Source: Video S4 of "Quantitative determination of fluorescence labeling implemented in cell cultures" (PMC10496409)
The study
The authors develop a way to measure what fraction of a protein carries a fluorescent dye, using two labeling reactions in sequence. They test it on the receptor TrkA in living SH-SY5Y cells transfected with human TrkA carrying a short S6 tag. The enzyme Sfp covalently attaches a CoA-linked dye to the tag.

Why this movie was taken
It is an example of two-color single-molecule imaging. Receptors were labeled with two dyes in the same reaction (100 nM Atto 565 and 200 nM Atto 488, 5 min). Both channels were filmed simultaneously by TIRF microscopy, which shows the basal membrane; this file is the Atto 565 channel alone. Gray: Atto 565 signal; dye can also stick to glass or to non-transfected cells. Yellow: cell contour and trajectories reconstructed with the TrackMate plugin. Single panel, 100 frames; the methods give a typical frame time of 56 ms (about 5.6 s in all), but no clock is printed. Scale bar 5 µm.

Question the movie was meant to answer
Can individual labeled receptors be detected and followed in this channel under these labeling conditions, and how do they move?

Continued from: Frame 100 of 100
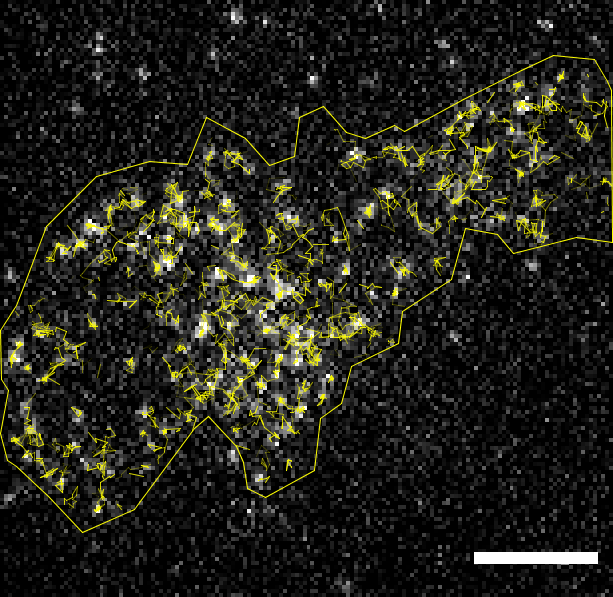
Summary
TrkA is a single-pass NGF receptor that diffuses laterally in the fluid plasma membrane. Sfp had covalently attached Atto 565 to the S6 tags of some receptors, so this channel reports only part of the labeled TrkA on the cell's underside. Labeled receptors already covered the adherent footprint at the start. By about 0.2 s short trajectories had formed, and from then to 5.6 s they kept turning back and crossing without a shared direction. The mobile part spreads at roughly 0.3 µm²/s, estimated without linking spots into tracks. This fits thermal diffusion rather than flow or transport and is close to the 0.5 µm²/s reported for most unstimulated TrkA in this cell line [PMC4307343].

Dense patches in mid-cell and above the lower projection gathered, changed shape and came apart, usually within 0.1 to 0.6 s, as receptors passed through the same area and dyes blinked. Among them, about a tenth of the spots stayed within roughly 0.1 µm for half a second or more, a few at the same places for most of the movie. The cell's signal fell by about a quarter, and no internalization could be identified.

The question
The movie answers it partly. Frames 1 and 5 show many diffraction-sized spots, about six times denser inside the contour than outside, and frames 5 to 100 show tracks across the footprint, so labeled TrkA can be detected and followed over short stretches. Frames 20, 44, 72 and 100 show mostly irregular, undirected paths alongside compact knots, so motion is mainly random, with a fixed minority. Segments fade from the display over about 1.7 s, so no frame shows a full history. Receptors lie only about 1 µm apart, so identity swaps are likely in mid-cell, blinking ends tracks early, and dye on glass can mimic immobile TrkA. Single-molecule status is not proven without intensity steps, and diffusion classes need quantitative track analysis.

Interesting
1. Fixed signals recur at the same places, for example at the far left margin, below and left of mid-cell, and just above the lower projection. Spots fixed for over a second are about as dense under the cell (3.2 per 100 µm²) as on bare glass (2.7), so stuck dye could account for many of them. Crowding breaks tracks inside the cell, so held TrkA is not excluded; earlier work found about 4% of unstimulated TrkA almost immobile [PMC4307343]. Confidence in fixed signals is high, in receptor confinement low. Test with non-transfected cells, actin disruption and a clathrin marker.

2. Receptor crowding returns to mid-cell and above the lower projection while individual patches dissolve. Part of this recurrence comes from fixed points within them; membrane there may also be richer in TrkA or closer to the glass. Confidence in recurrence is moderate, in cause low. Test with a uniform membrane dye in TIRF and sparser labeling.

3. Labeled TrkA thins unevenly. The lower-left lobe loses about half its signal and the sparse left interior about a third, while mid-cell loses about a fifth and the upper-left rim almost none. In the Atto 488 recording of the same cell these four regions all lose about a third, which argues against membrane lifting off the glass. Chance bleaching and movement of few receptors is likelier. Confidence is moderate in the pattern, low in cause. Test with interference reflection microscopy and photobleaching recovery.

